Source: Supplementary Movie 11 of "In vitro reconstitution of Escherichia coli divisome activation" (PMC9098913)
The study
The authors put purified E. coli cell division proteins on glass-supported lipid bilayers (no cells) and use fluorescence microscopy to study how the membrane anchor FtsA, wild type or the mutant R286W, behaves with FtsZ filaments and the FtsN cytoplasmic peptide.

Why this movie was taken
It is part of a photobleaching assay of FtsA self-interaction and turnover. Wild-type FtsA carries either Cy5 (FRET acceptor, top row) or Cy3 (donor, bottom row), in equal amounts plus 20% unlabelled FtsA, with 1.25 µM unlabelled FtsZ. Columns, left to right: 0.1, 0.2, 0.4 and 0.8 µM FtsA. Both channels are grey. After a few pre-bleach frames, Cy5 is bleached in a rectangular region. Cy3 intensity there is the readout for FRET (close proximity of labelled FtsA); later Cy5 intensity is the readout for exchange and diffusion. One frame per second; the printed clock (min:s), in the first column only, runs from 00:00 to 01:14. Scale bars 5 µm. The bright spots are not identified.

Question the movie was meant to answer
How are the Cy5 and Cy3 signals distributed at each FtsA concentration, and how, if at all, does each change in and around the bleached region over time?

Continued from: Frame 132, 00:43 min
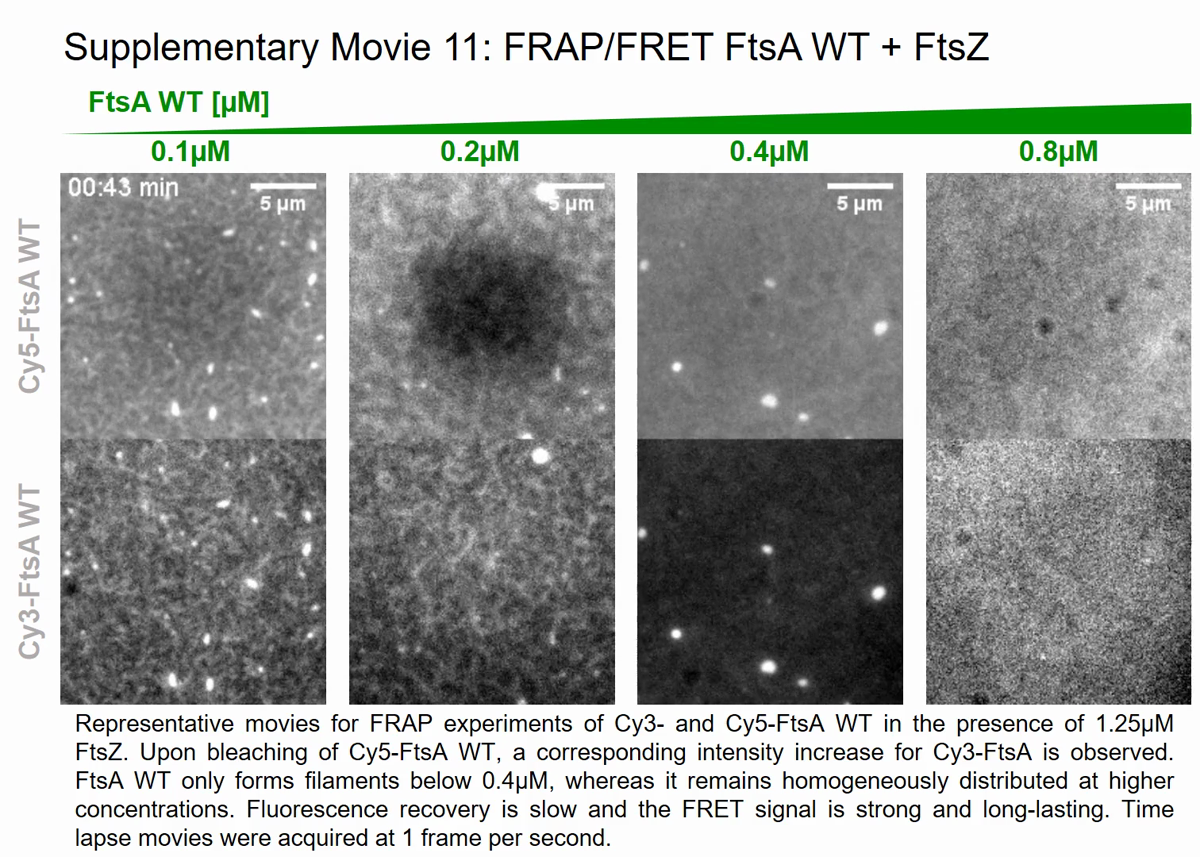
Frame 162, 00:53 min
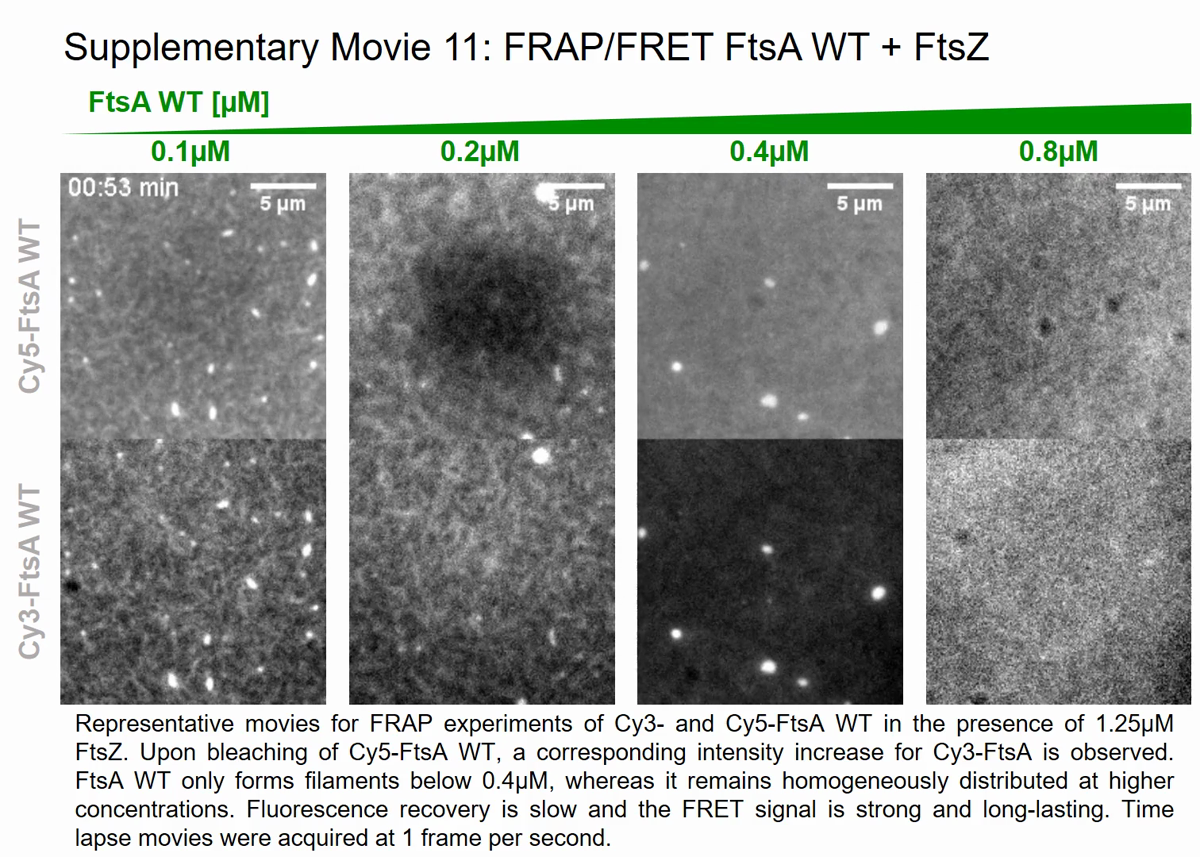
The FtsA layer changes slowly over these ten seconds, as the last part of the bleached pool is replaced. At 0.2 µM the Cy5-poor core persists about 48 seconds after the bleach with roughly a third of its deficit left. It lightens further and its margin grows more gradual and rounded, with strands still shifting at the edge. This continues to suggest short-range mixing plus exchange with solution, slowed perhaps because FtsA bound to itself and to FtsZ stays on the membrane for tens of seconds. Cy3-FtsA keeps a broad, weak excess over this region, about a third of its first gain, as expected if some donors still lack acceptor neighbours, although its limits no longer match the rectangle closely.

At 0.1 µM the remaining Cy5 deficit is barely visible while the mesh keeps rearranging, and its Cy3 gain is nearly gone. At 0.4 µM the layer is even.

At 0.8 µM Cy5 brightness rises and falls between frames, but inside and outside the rectangle together. The contrast between them keeps shrinking, to less than a tenth of the original deficit, so recovery there is nearly complete; the darker side that remains matches the unevenness present before the bleach and is probably illumination.

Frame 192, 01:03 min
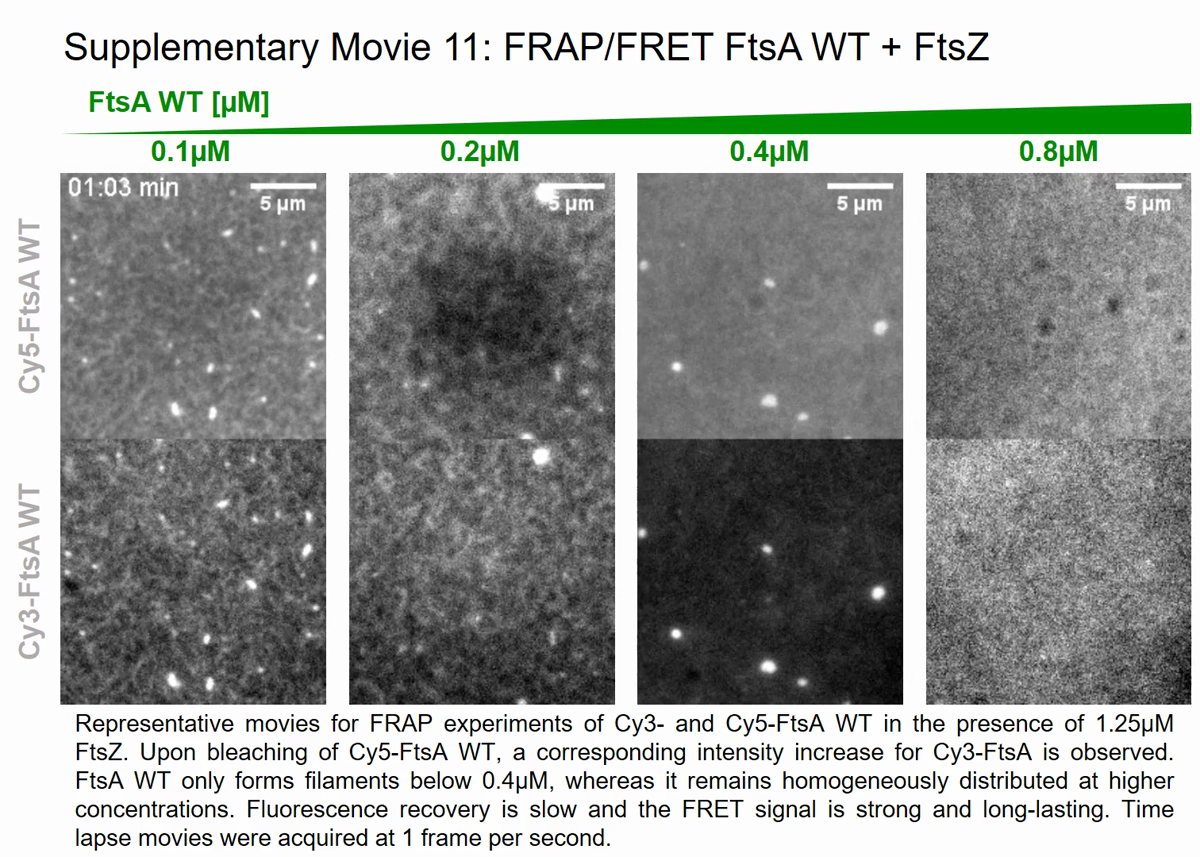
Acceptor replacement continues slowly, and the FtsA layer changes little to the eye in these ten seconds. At 0.2 µM the Cy5-poor core is still visible about 58 seconds after the bleach, lighter and more mottled, with a rounded, diffuse margin; about a quarter of its deficit is left. Strand paths there keep shifting at a similar pace: the pattern loses about half its likeness to itself in 15 to 20 seconds, while half of the acceptor took about 25 seconds to return. FtsA is thus exchanged only somewhat more slowly than the filament pattern is redrawn, which fits FtsA held on the membrane for tens of seconds by contacts with itself and with FtsZ. Cy3-FtsA keeps a weak, broad excess over this region, also about a quarter of its first gain, consistent with some donors still short of acceptors.

At 0.1 µM the mesh rearranges over an almost erased deficit, and the 0.4 µM layer stays even. At 0.8 µM brightness still varies between frames, but the bleached area now differs from its surroundings hardly more than before the bleach, so recovery there is essentially complete.

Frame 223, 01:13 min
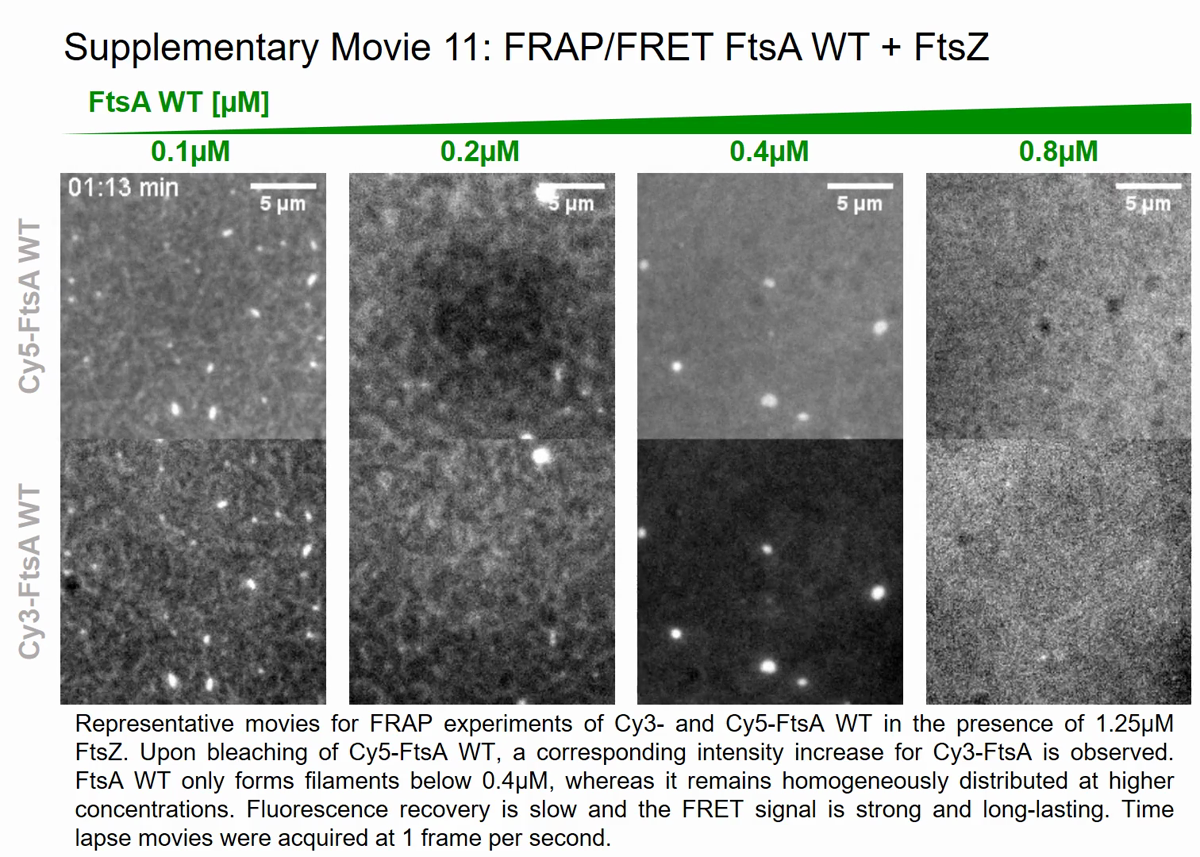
The FtsA layer barely changes over these ten seconds, and the assay ends with acceptor exchange visibly incomplete only at 0.2 µM. There the Cy5-poor core persists about 68 seconds after the bleach with roughly a fifth of its deficit left, lighter and with a more diffuse, mottled margin, while strands in both channels keep shifting. Both the filament pattern and most of the bleached FtsA have therefore been replaced within about a minute, and the remainder is probably kept on the membrane by contacts with other FtsA and FtsZ that allow only local mixing. Cy3-FtsA keeps a weak, broad excess there, about a quarter to a third of its first gain, consistent with lasting dequenching.

At 0.1 µM the rearranging mesh hides a remaining deficit of about a tenth, and the 0.4 µM layer stays even. At 0.8 µM brightness still fluctuates in both channels, but the Cy5 contrast of the rectangle has closed to within a few percent and the Cy3 gain is gone. FtsA proximity is thus supported at all four concentrations by the initial Cy3 gain, and that gain faded as fresh acceptor returned, slowest at 0.2 µM.

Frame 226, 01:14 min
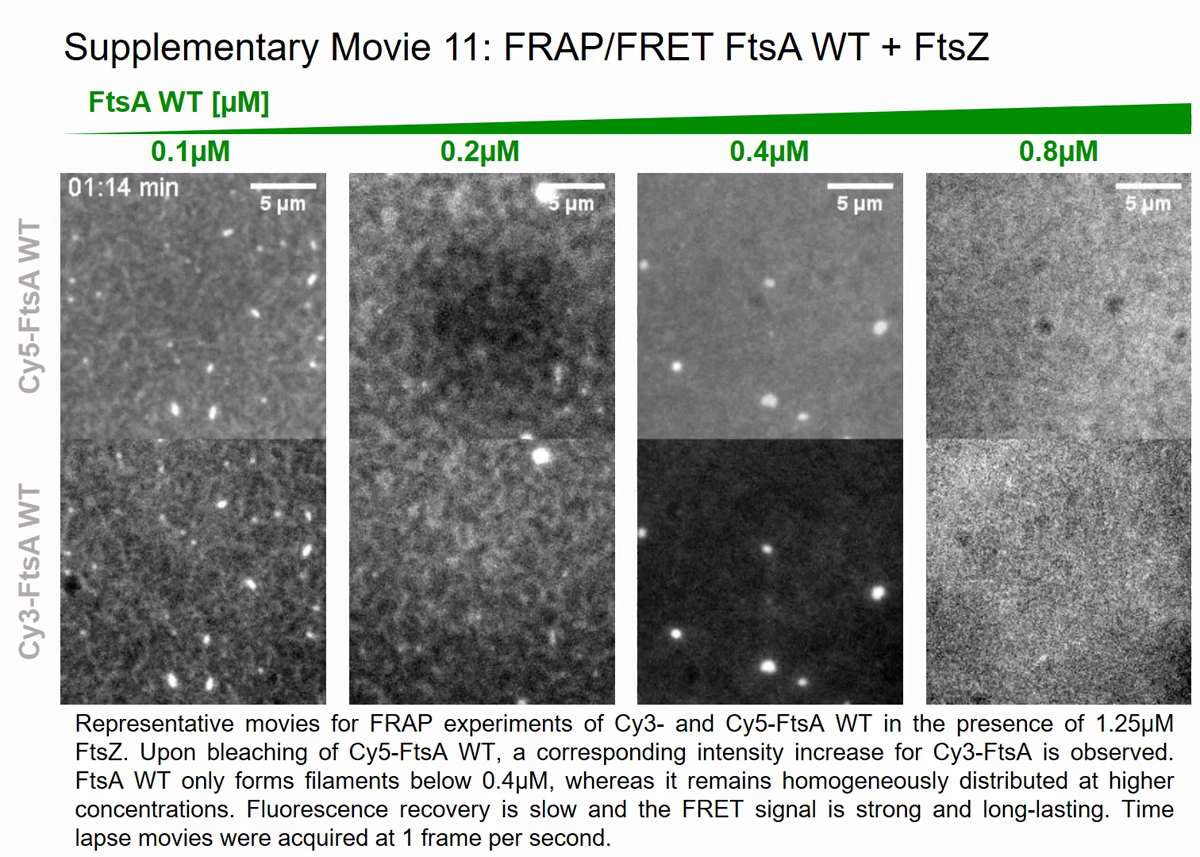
The FtsA layer does not visibly change in this last second, so the movie ends with Cy5 exchange still incomplete at 0.2 µM, about 69 seconds after the bleach. The faint Cy5-poor core there keeps its depth and diffuse margin, and Cy3-FtsA keeps its weak, broad excess, consistent with a remainder of FtsA that stays on the membrane for a minute or more and mixes only locally. FtsA still forms a mesh at 0.1 and 0.2 µM and an even layer at 0.4 and 0.8 µM.

At 0.8 µM both channels brighten within one second, too fast and too uniform to be acceptor return, so this is a whole-field flicker that leaves the recovered contrast unchanged. The authors' caption calls the FRET signal long-lasting; in these examples the Cy3 gain lasts beyond a minute only at 0.2 µM.

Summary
FtsA anchors FtsZ filaments to the membrane and binds itself. In this movie wild-type FtsA forms a shifting mesh at 0.1 and 0.2 µM, presumably along unlabelled FtsZ, and an even layer at 0.4 and 0.8 µM. At 00:05 Cy5 acceptors are destroyed in a rectangle, and Cy3-FtsA brightens there at all four concentrations. Labelled FtsA molecules were therefore within nanometres of each other, along strands in the mesh and throughout the even layer, consistent with self-association.

Acceptor returns over tens of seconds. Half of the Cy5 deficit has filled about 8 to 9 seconds after the bleach at 0.4 and 0.8 µM, 15 seconds at 0.1 µM and 25 seconds at 0.2 µM. By 01:14 the deficit is almost gone at 0.4 and 0.8 µM, about a tenth remains at 0.1 µM and about a fifth at 0.2 µM, where a blurred core is still visible. Uniform refilling behind nearly fixed borders in the even layers favours exchange with solution; softening borders at 0.1 and 0.2 µM suggest slow local mixing as well. FtsA thus probably stays membrane-bound for seconds to tens of seconds, held by FtsA and FtsZ contacts.

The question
The movie largely answers the question. The distributions are clear at 00:00: both channels show a mesh at 0.1 and, more faintly, 0.2 µM, and a nearly even layer at 0.4 and 0.8 µM. The response to bleaching is clear from 00:05: Cy5 falls and Cy3 rises in the same rectangle in every column. Cy5 then returns in every column, slowest at 0.2 µM. The Cy3 gain fades as it does so: it is gone at 0.4 µM by 00:23 and at 0.8 µM by 00:33, down to about a fifth at 0.1 µM by 00:33, and about a quarter of it is left at 0.2 µM at 01:14. The display contrast changes at 0.2 and 0.8 µM, so brightness by eye understates recovery there, and these fractions, judged against the surrounding layer, are approximate. Single examples prevent a firm ranking of FRET or recovery between concentrations.

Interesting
First, recovery is slowest in the 0.2 µM mesh, not in the densest layer. Its strand pattern is half redrawn in 15 to 20 seconds and half of its acceptor returns in about 25, so FtsA and the filament pattern turn over at similar paces. FtsA may leave when its strand is dismantled, or FtsZ contacts may slow its exchange. I am fairly sure of the timing in this example, less of the cause. Labelled FtsZ imaged alongside FtsA, with single-molecule lifetimes of both, would test it.

Second, in the even layers the Cy3 gain fades about twice as fast as Cy5 returns, while in the meshes the two run nearly in parallel. In a crowded layer each donor may have several acceptor neighbours, so few returning acceptors requench it; a fading photoproduct or extra Cy3 bleaching could add. Confidence is moderate. Varying the acceptor fraction, dye-only bleaching controls and donor lifetime imaging would separate these.

Third, an aggregate inside the rectangle at 0.4 µM loses about half its Cy5 and regains most of it, with a small remainder lagging behind the surrounding layer. Aggregates may therefore hold both exchanging and stuck FtsA. This is one saturated spot, so confidence is low. Bleaching many aggregates and labelling lipid and FtsZ would show their content and turnover.

